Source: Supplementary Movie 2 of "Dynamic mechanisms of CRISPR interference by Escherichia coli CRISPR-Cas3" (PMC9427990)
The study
The authors rebuild the E. coli type I CRISPR-Cas3 system from purified parts and test how the RNA-guided complex EcoCascade and the helicase-nuclease EcoCas3 act on DNA, using biochemical assays and high-speed atomic force microscopy (hs-AFM). No cells are filmed.

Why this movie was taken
It belongs to the hs-AFM observations of EcoCascade/crRNA with a linear dsDNA (645 bp in the text, 674 bp in a legend) carrying one PAM-flanked target site 219 and 423 bp from its ends. The text describes DNA on a mica-supported lipid bilayer in buffer at about 30 °C, with EcoCascade added during imaging (about 20 nM); EcoCas3 is added only in later experiments. There is no fluorescence: the image is surface topography, presumably brighter where taller. Three panels side by side, probably separate recordings (not stated). Green triangles are added marks, apparently pointing to EcoCascade. Printed clock 0.00 to 39.25 s, about 0.25 s per frame. Scan area not stated for this movie (200 × 200 nm for the related figure).

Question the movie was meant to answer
How does EcoCascade interact with the DNA over time?

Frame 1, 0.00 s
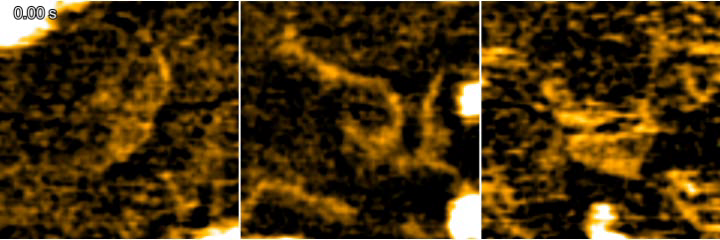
Each panel holds purified parts of a bacterial immune system: linear dsDNA lying on a supported lipid bilayer, and EcoCascade, a roughly 400 kDa assembly of Cas proteins around one crRNA. From other work, EcoCascade samples DNA through weak contacts, its Cas8 subunit reads the PAM, and the duplex next to it is melted so that the crRNA can pair with about 32 nucleotides, forming an R-loop. A full R-loop locks the complex in place and lets it recruit Cas3, which is absent here. The movie asks how EcoCascade meets the DNA: by brief collisions, by sliding along it, or by stable binding at its single target.

At the start, no DNA-bound EcoCascade can be identified with confidence. In the middle panel DNA runs as thin, bent strands; in the left panel only a short stretch is clear, and in the right the DNA is smeared, probably because loosely held segments move during the scan. Much taller bodies sit mostly at the field edges. They could be EcoCascade, singly or clustered, or other adsorbed material. One lies where a strand in the middle panel ends, but a single frame cannot separate binding from chance proximity.

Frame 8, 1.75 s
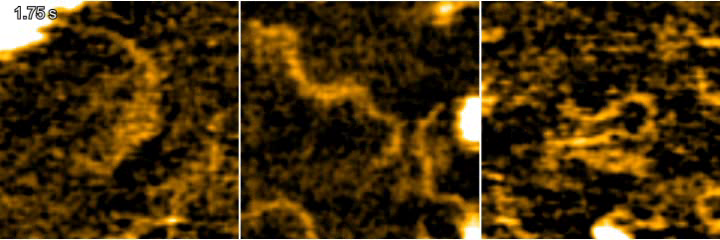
The DNA is held loosely enough on the lipid bilayer to keep changing shape, and no EcoCascade binding can be identified yet. In the middle panel, the long strand goes from fairly straight to wavy within about a second, and its hooked end becomes hard to trace. It meets the neighbouring strand at about 0.5 s, then separates. Part of the common downward shift is probably drift, but the changing bends are not. Thermal motion is the likely driver: duplex DNA is stiff over about 50 nm, so it bends gently. In the right panel, the smear partly resolves into a loop, which supports the idea of mobile segments.

The neighbouring strand still leads toward the lower tall body, so contact remains possible, though binding is unproven. In the right panel, a tall object appears at the left edge at 1.50 s and is gone by 1.75 s, perhaps a diffusing EcoCascade or a scan artefact.

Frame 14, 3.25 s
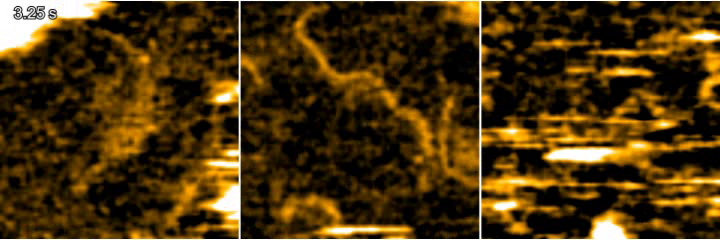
Tall, mobile material, probably EcoCascade, now reaches the surface near DNA in all three recordings, though none is shown to be bound. In the left panel it flashes at the lower edge at 2.00 s, then from 2.50 s keeps reappearing beside the faint DNA at the right edge. In the right panel it arrives at 2.75 s where a short DNA segment lies, looks partly compact at 3.00 s, and by 3.25 s tall streaks cross the field, one over the DNA. Streaks mean the object moved between scan lines, as expected for brief or sliding contacts; streaks this widespread could also reflect unstable tip tracking.

In the middle panel, both tall bodies vanish at 2.75 s, but this is not unbinding: the strands jump sideways together and new DNA enters opposite, so the bodies probably left the field. The long DNA keeps flexing without kinking around a protein. A tall streak near the lower strand at 3.25 s is too brief to interpret.

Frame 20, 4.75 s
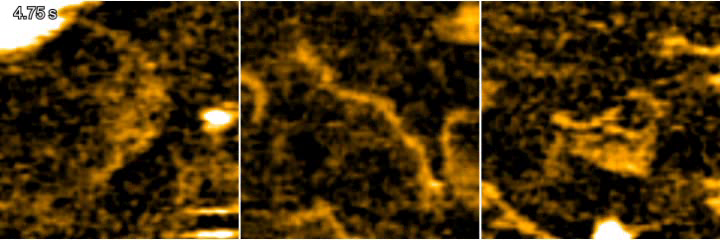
EcoCascade probably touches DNA in short visits here. In the left panel a tall body lands on the lower part of the faint, smeared DNA arc at 4.00 s and is gone by 4.25 s, so this contact lasts under half a second. It is absent from that spot in the frames on either side, so it came from solution or moved faster than the 0.25 s scan. A similar one-frame visit occurs at 3.50 s in the middle panel, where the long strand's end nears its neighbour. Such brevity fits weak sampling before a stable R-loop: a related Cascade leaves DNA after about 0.15 s when a search fails (PMC10281945). The tip could also dislodge a bound complex.

Tall material keeps returning beside the right-edge DNA of the left panel throughout this interval, in a different place from frame to frame. At 4.75 s it is compact rather than streaked, so it has perhaps paused, but binding is unproven.

In the right panel the field-wide streaks vanish at once and looped DNA returns, so they were more likely tip instability than sliding protein.

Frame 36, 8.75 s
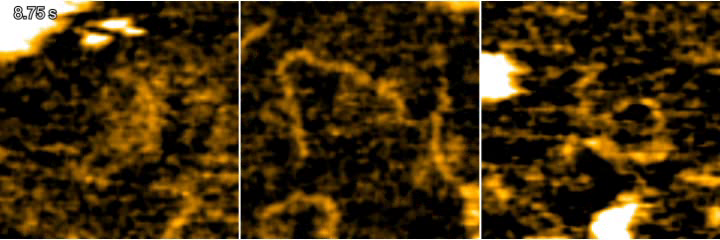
EcoCascade still appears to sample the surface without settling on DNA. In the left panel, the particle that looked compact near the right-edge DNA is streaked at 5.50 s and gone from that spot by 6.00 s, so its compact look was only a pause. Another tall body arrives beside the upper end of the DNA arc at 7.00 s, is still compact at 8.00 s, and is broken up and shifted toward the large neighbouring mass by 8.75 s. It lingers for about 1.75 s, longer than the earlier visits, perhaps touching the DNA end, though the mass could also be holding it. A single short streak crosses the arc itself at 7.75 s.

In the middle panel, the long DNA curls its upper end into a hook by 7.50 s, and its lower end then retreats from the neighbouring strand. No tall body sits on the bend, so thermal motion probably suffices.

In the right panel, the DNA keeps rearranging around an open loop. The body below it hardly moves, perhaps stuck to the bilayer, and another appears at the left edge by 8.75 s.

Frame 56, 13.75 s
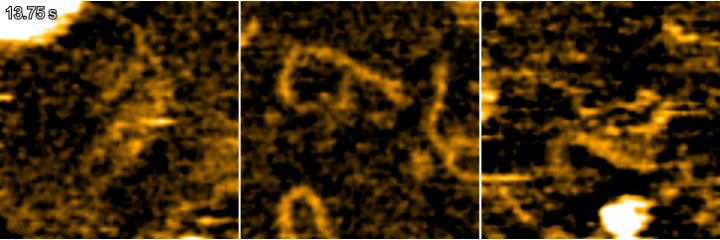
The DNA is still mostly flexing freely, with only passing candidates for EcoCascade contact. In the left panel, the broad smear sharpens at 13.00 s into one thin, bent strand, then blurs again by 13.75 s. This supports the idea that the smear is a single mobile duplex moving during the scan, briefly held flatter by the bilayer. Small tall marks touch that DNA at 10.75 and 13.75 s, perhaps fleeting EcoCascade contacts, but single frames cannot exclude tip artefacts.

In the middle panel, the hooked arm of the long DNA curls inward over about two seconds and stays curled, while the other end touches the neighbouring strand from about 9.25 s, on and off, and parts from it by 12.00 s. No tall body sits on the curl, so thermal bending still suffices. The body near the neighbour's lower end is last clearly tall at 9.75 s, though loss at the field edge need not be unbinding.

In the right panel, the lower body stays put while the DNA beside it reshapes, so it is probably stuck to the bilayer, but a strand leads toward it at 12.25 s, so DNA contact is possible.

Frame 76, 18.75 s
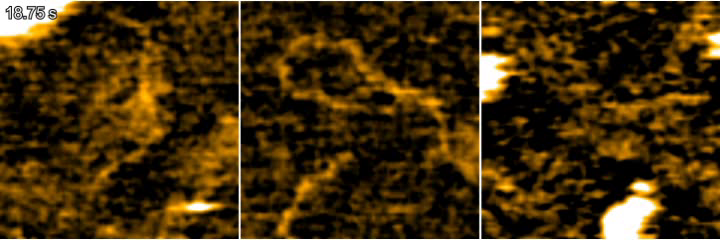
EcoCascade may be sitting on DNA in the right panel, the best binding candidate so far. Thin DNA runs into the lower tall body from one side and leaves on the other, clearest at 14.50 and 18.00 s, so the body need not be merely stuck to the bilayer. It has been there since the movie began, far longer than any visit, but its arrival was never seen. The arms make a shallow bend there. Other work shows that Cascade bends its target, but neither an R-loop nor target identity can be read here, and DNA could be lying against an adsorbed cluster. By 18.75 s the body looks bigger and a tall body is again at the left edge. Neither needs a new arrival: the lower body is cut by the field edge and its visible part was as large at 12.00 s, and the left edge held tall material then too. Only the small patch beside it at 18.75 s could be new.

In the middle panel, the long DNA's free end repeatedly meets and leaves its neighbour, and a hairpin-like bend in the lower strand opens by 18.75 s, all without a tall body, fitting thermal motion. The left panel still shows only intermittent particles near mobile DNA.

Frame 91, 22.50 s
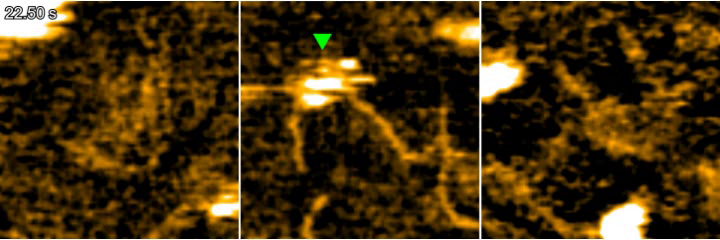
EcoCascade now reaches the long DNA in the middle panel, the clearest encounter so far. At 22.00 s the strand's arch is bare; by 22.25 s tall material covers its crest, where the authors' triangle appears, and it is still there at 22.50 s. No tall body lay beside the arch just before, so the complex probably arrived from solution rather than sliding in from an end. DNA emerges on both sides, so this is an internal contact. The arms look unequal, compatible with the off-centre target, but the longer arm's end is unclear at 22.50 s where it nears the neighbouring strand.

The tall signal is broken into several streaks, so the complex is probably still moving between scan lines, or more than one is present. That fits initial weak sampling, though it does not exclude a bound complex jostled by the tip. The arch formed before contact, so this bend cannot be credited to EcoCascade.

In the right panel, a strand again leads toward the persistent lower body, keeping binding there plausible. The left panel still shows only blurred DNA and intermittent particles.

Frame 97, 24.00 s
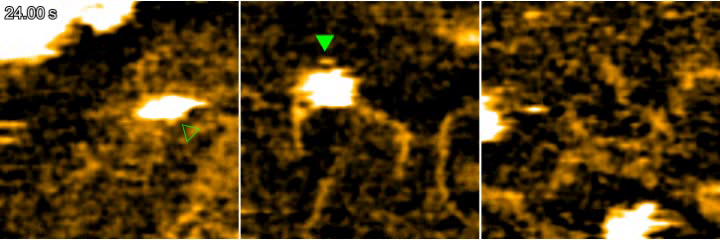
EcoCascade now appears to be held at one place on the long DNA in the middle panel. Tall material stays at the arch's crest from 22.25 s onward, 1.75 s so far and longer than most visits earlier, with a DNA arm leaving on each side and no clear travel toward an end. It thins to scattered streaks at 23.75 s, then is compact at the same spot by 24.00 s. A tethered, wobbling complex is the simplest reading, but rapid release and rebinding, or replacement by another complex, would look the same.

The longer arm leaves the neighbouring strand by 23.50 s and swings down, exposing its end. The shorter arm now measures about two-fifths of the DNA's traced length, against the one-third expected for the off-centre target. That is compatible, but R-loop formation cannot be read from height.

In the left panel, the DNA sharpens at 23.75 s, and a tall body lands along it at 24.00 s, marked by an open triangle of unstated meaning. It is probably a new EcoCascade contact, so far seen in one frame. In the right panel, binding at the lower body remains unresolved.

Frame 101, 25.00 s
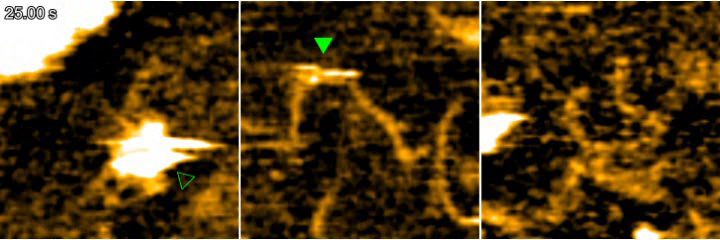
EcoCascade now appears to stay on the left panel's DNA rather than touch and leave. A tall body is present in all five frames from 24.00 to 25.00 s, unlike most earlier visits there. It first jumps down with some shared drift, then shifts back and forth relative to the large corner mass. Blurred DNA lies above it from 24.25 s, and at 24.75 s a short stub above and a blurred arm below suggest an internal contact, though the path is not sharp enough to prove it. A complex riding on a loosely held strand would do this, and short-range sliding is not excluded. Its broadened outline could be motion between scan lines or a second complex.

In the middle panel, the complex holds the arch's crest until 24.75 s, then shrinks to thin streaks. Such thinning reversed at 23.75 s, so release is unproven; wobble or tip disturbance remains possible. The longer arm straightens, then bends back toward the neighbour, moving freely while the crest stays occupied.

In the right panel, the lower body slips mostly beyond the field, which need not be unbinding.

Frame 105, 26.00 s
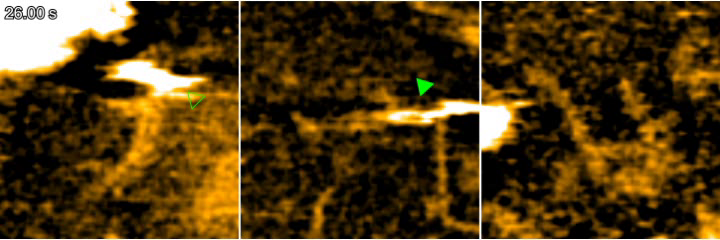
EcoCascade moves off the arch's crest in the middle panel, the first good candidate for travel along DNA. The complex is compact again at the crest by 25.50 s, so the earlier thinning was not lasting release. At 25.75 s the tall body lies lower, about where the longer arm ran, with short DNA pieces still visible near the old arch. By 26.00 s the arch is gone, and a faint strand leads to streaked tall material beside the neighbouring strand's upper end. Sliding or hopping along the arm fits, and would argue against a locked R-loop. The DNA moved too, however, so a still-bound complex swinging with it would look similar, and replacement is possible.

In the left panel, two tall bodies appear at 25.25 s, either two complexes or one caught twice as it jumped. Afterward, tall material stays near the corner mass, with a curved DNA arm leading down from it. This supports attachment, but the mass could be holding it. The right panel shows no clear binding change.

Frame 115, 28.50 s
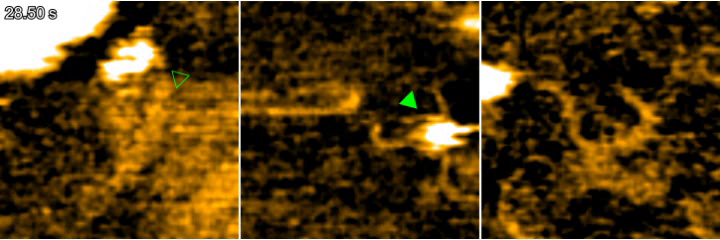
EcoCascade in the middle panel now moves between DNA contacts rather than staying locked at one. At 26.25 s it lies above the neighbour's upper end, with a curved strand of long DNA leading up to it. At 26.50 s it is back beside one DNA arm and a curled one, while the neighbour is bare. This quick return weakens one-way sliding; a complex swinging with its DNA fits better. At 26.75 s only streaks lie beside a largely bare arch. At 27.00 s tall material is on the long DNA again, with a small DNA loop above it, and at 27.25 s it sits partway toward the neighbour, whose upper end carries a separate small streak. From 27.50 s it is at the tip of a third, lower strand, with the long DNA apparently bare above it at 28.00 s, and by 28.50 s over the neighbour, with a short hooked arm attached. Hopping or transfer between strands could explain this, as could several complexes or tip-driven displacement. None of this resembles a stable R-loop.

In the left panel, the candidate stays over four seconds, with DNA leading away at 26.50 s, supporting tethering, though the nearby mass may still hold it. In the right panel, the DNA flexes into a cup without a clear new contact.

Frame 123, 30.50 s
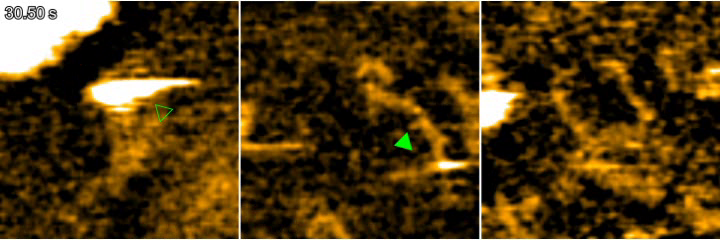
EcoCascade in the middle panel keeps making short contacts at different places on DNA. The neighbouring strand, covered at 28.50 s, is bare at 28.75 s, while tall streaks lie below the long DNA's arch. By 29.25 s the tall signal is on that DNA's upper arm, where it remains at 29.50 s. The arm is bare again at 29.75 s, with only thin streaks near the neighbour. At 30.00 s two tall patches lie at the long DNA's lower end, one reaching toward the neighbour: two complexes, or one caught twice. At 30.25 s one body sits where that end meets another strand, and at 30.50 s it is thinner but still near that end.

One complex sliding along the duplex, then hopping or passing between strands, would fit. So would separate complexes landing in turn, because no continuous path is resolved. The streaks' length follows the scan lines, so it does not measure sliding.

In the left panel, the candidate has lasted over six seconds, with a blurred DNA arm still below it. This strengthens tethering, but cannot show an R-loop. The right panel's DNA reshapes without a clear contact.

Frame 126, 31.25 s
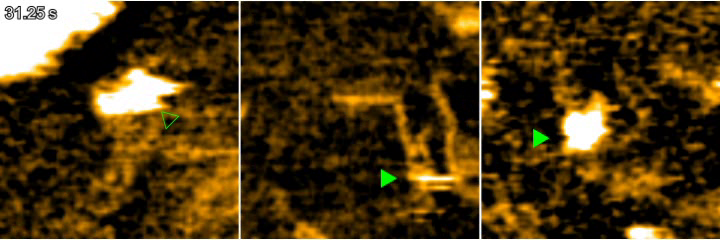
EcoCascade now appears to land on the right panel's DNA. At 30.50 s two DNA arms lead down into a cup, which blurs at 30.75 s. By 31.00 s a compact tall body sits near its base and remains at 31.25 s. The left-edge body is still present at 31.00 s, so the newcomer probably came from solution rather than from there. A faint DNA stretch leads to it from above, but two frames cannot distinguish weak sampling from target binding.

In the middle panel, tall signal appears at 30.75 s both across the long DNA's arm and near its lower end. Two complexes, or one caught twice during the scan, could explain this. By 31.25 s thin tall streaks span the gap between that end and the neighbouring strand. A complex swapping between duplexes would fit, but bridging is unproven.

The left candidate persists past seven seconds, further supporting tethering, though the adjacent mass may still hold it.

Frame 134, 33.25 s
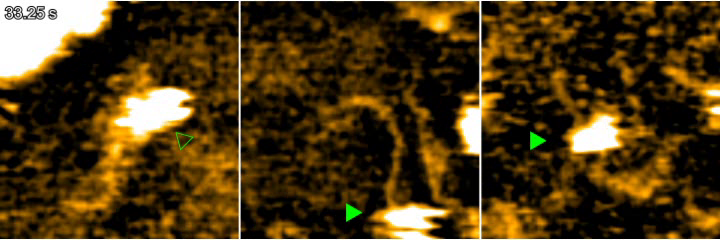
EcoCascade now stays on the right panel's DNA, strengthening the case for binding there. The complex remains compact at the base of the DNA cup for over two seconds, while the arms above it sway. One arm leads into it and the second reaches its side at 31.50 and 33.00 s, suggesting an internal contact. The cup existed beforehand, so its bend is not evidence of an R-loop.

In the middle panel, two tall bodies at 31.50 s suggest two complexes, or one caught twice. By 32.00 s a large body lies where the long DNA nears its neighbour; it is smaller by 32.50 s and only a thin streak at 32.75 s. By 33.00 s tall material sits farther down, beneath both strands, having moved more than the DNA arch. Sliding toward the ends or hopping would fit, as would replacement; both strands lead into it at 33.25 s, making bridging more plausible.

In the left panel, the candidate passes nine seconds and separates further from the corner mass while DNA still trails below, so the mass is less likely to be holding it. A faint DNA-like stub above it at 31.50 and 32.50 s hints at a second arm.

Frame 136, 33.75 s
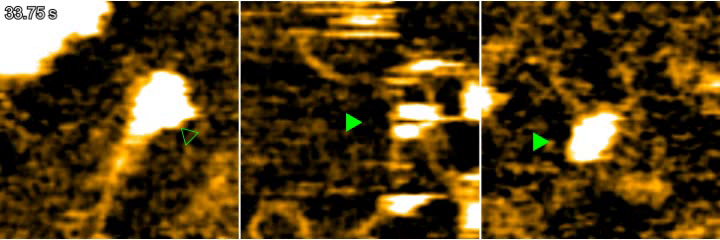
EcoCascade stays attached in the left and right panels. In the left panel, the DNA trailing from the complex sharpens from a blur into one thin, nearly straight arm running into its base, while the complex itself turns from ragged to compact. After almost ten seconds, this makes real tethering likely, with the DNA now lying flatter on the bilayer. No second arm can be traced now, but faint stubs above the complex at 24.75 and 32.50 s suggest that one exists and is often too mobile to resolve.

In the right panel, two faint arms converge on the complex in a V by 33.75 s, strengthening the internal contact held since 31.00 s. Neither case shows an R-loop directly.

In the middle panel, the complex stays beneath both strands at 33.50 s. By 33.75 s, tall material lies much higher, but the arch is gone and new DNA enters below. The scan field therefore probably shifted, so this is not evidence of sliding or hopping. DNA-like arms still run near it, leaving bridging possible.

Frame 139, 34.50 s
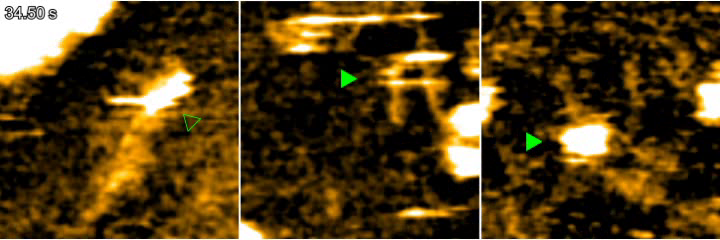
EcoCascade in the middle panel probably stayed with its DNA through the field shift. The long DNA's arch reappears at 34.00 s, higher in the field, with its lower limb again leading into the tall complex, so the jump at 33.75 s was mostly a shift of the scan. Two further DNA-like arms hang below the complex at 34.00 s. A complex holding two duplexes would fit, but crossing DNA or several complexes could look the same. It is compact at 34.25 s, then only thin streaks above the two arms at 34.50 s, so it may be wobbling, displaced or leaving; one frame cannot tell.

In the left panel, the complex shrinks from a compact body to a narrow, streaked one while its DNA arm blurs again. Both probably became more mobile together, and tall signal remaining at the arm's end supports continued tethering.

In the right panel, the complex remains compact for about 3.5 s, with arms intermittently visible above it, consistent with lasting binding.

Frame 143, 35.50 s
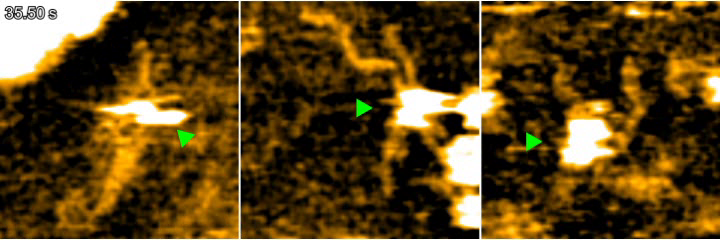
EcoCascade in the left panel now makes what looks like an internal contact. At 34.75 s the complex caps the upper end of its DNA arm; a blurred stub appears above it at 35.00 s and is a thin, short arm by 35.50 s, with the longer arm below. The faint stubs seen above it earlier favour a mobile arm that has now settled flat, although sliding inward from near an end is not excluded. The authors' triangle changes from open to filled here, perhaps marking a change in binding. The unequal arms fit the off-centre target, but do not prove an R-loop.

In the middle panel, the complex sits with a short DNA arm at 35.00 s while the adjacent strand runs bare. After streaks at 35.25 s, a tall body covers the junction at 35.50 s, with two DNA arms above and two below. Parting and rejoining like this supports EcoCascade bridging or swapping between duplexes, though crossing DNA or a second complex remains possible.

The right panel's image is unchanged from 34.75 s, so that recording has probably ended and adds no further residence time.

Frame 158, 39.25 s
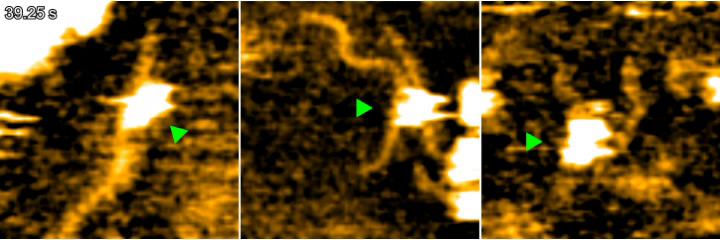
EcoCascade in the left panel now stays at one internal site on its DNA, the movie's best candidate for stable target binding. A short arm above and a longer one below persist through most of this interval, while the complex turns from streaked to mostly compact. Both arms sway and the complex shifts with them, but it makes no steady progress along the strand, unlike the earlier hopping or sliding candidates. Tall material has been on this DNA for about 15 seconds, far longer than the sub-second visits. A locked R-loop would explain such holding, but height cannot show strand pairing. The longer arm reaches the field edge, so the arm ratio cannot be measured. If this field is 200 nm wide, as in the related figure, the short arm is about 62 to 69 nm, close to the roughly 74 nm expected from the target to the nearer end. That is suggestive, but depends on the assumed scale. Another particle flickers at the left edge without settling on the DNA.

In the middle panel, the complex still joins several DNA arms at 35.75 s, keeping bridging plausible. That image is unchanged afterward, and the right panel remains frozen, so neither adds residence time.

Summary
EcoCascade carries a crRNA, samples DNA through weak contacts, reads a PAM and, at a match, opens the duplex into an R-loop that can recruit Cas3 (known from other work; Cas3 is absent here). For about 22 s, DNA mostly flexes freely on the bilayer, while probable EcoCascade makes sub-second visits (4.00 s, left) and one longer stay beside a DNA end (7.00–8.75 s, left). A tall body in the right panel, there from the start until it slips out of the field at about 24.25 s, has DNA leading into it (14.50 and 18.00 s), but binding stayed ambiguous. In the middle panel, EcoCascade reaches the long DNA's arch at 22.25 s and holds its crest, with flickering, until about 25.50 s. Tall signal then appears at changing places on several strands, and at 35.50–35.75 s a complex sits where DNA arms meet, before that recording freezes. In the left panel, a complex arrives at 24.00 s and wobbles, with faint hints of a second arm, and from 35.50 s has an arm on each side, kept to 39.25 s. In the right panel, one lands at the base of a DNA cup at 31.00 s and stays until that recording freezes at 34.75 s.

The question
The movie answers partly. EcoCascade meets DNA in at least two ways: brief or shifting contacts (left, 4.00 s; middle, 25.75–33.00 s) and lasting attachment (left, 24.00–39.25 s; right, 31.00–34.75 s). The middle panel also shows that holding one place for about three seconds need not be final. Seconds alone do not prove a locked R-loop, since one earlier study reported stays of several seconds at single PAMs for E. coli Cascade (reviewed in PMC10281945). Arrival from solution is likely at 22.25 and 31.00 s. Sliding, hopping and transfer between strands remain candidates, because movement between 0.25 s frames is not resolved and replacement by another complex looks the same. The arms are compatible with the off-centre target: the middle crest's shorter arm is about two-fifths of the traced DNA against one-third expected, and the left short arm is about 62–69 nm against 74 nm if the field is 200 nm wide. Neither target identity nor R-loop formation can be read from height.

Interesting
First, EcoCascade may hold two duplexes at once (middle, 33.25 and 35.50–35.75 s), which could let it pass between DNAs without release. Confidence is low to moderate, since crossing strands or several complexes would look similar. Two-colour single-molecule tracking with competitor DNA could test it.

Second, the left panel's DNA and complex sharpen and blur together (33.75, 34.50 and 39.25 s). Binding, perhaps with contact to the bilayer, may anchor the DNA. Confidence is moderate for coupled motion, low for the cause. Comparing DNA fluctuations before and after binding, on target and target-free DNA and different bilayers, would help.

Third, two lasting contacts began on DNA already curved: the arch (22.25 s) and the cup (31.00 s). EcoCascade might favour bends, or bent DNA may simply be common here. Confidence is low with two cases. Curvature at landing sites could be compared with bare DNA, and binding measured on minicircles versus linear DNA.

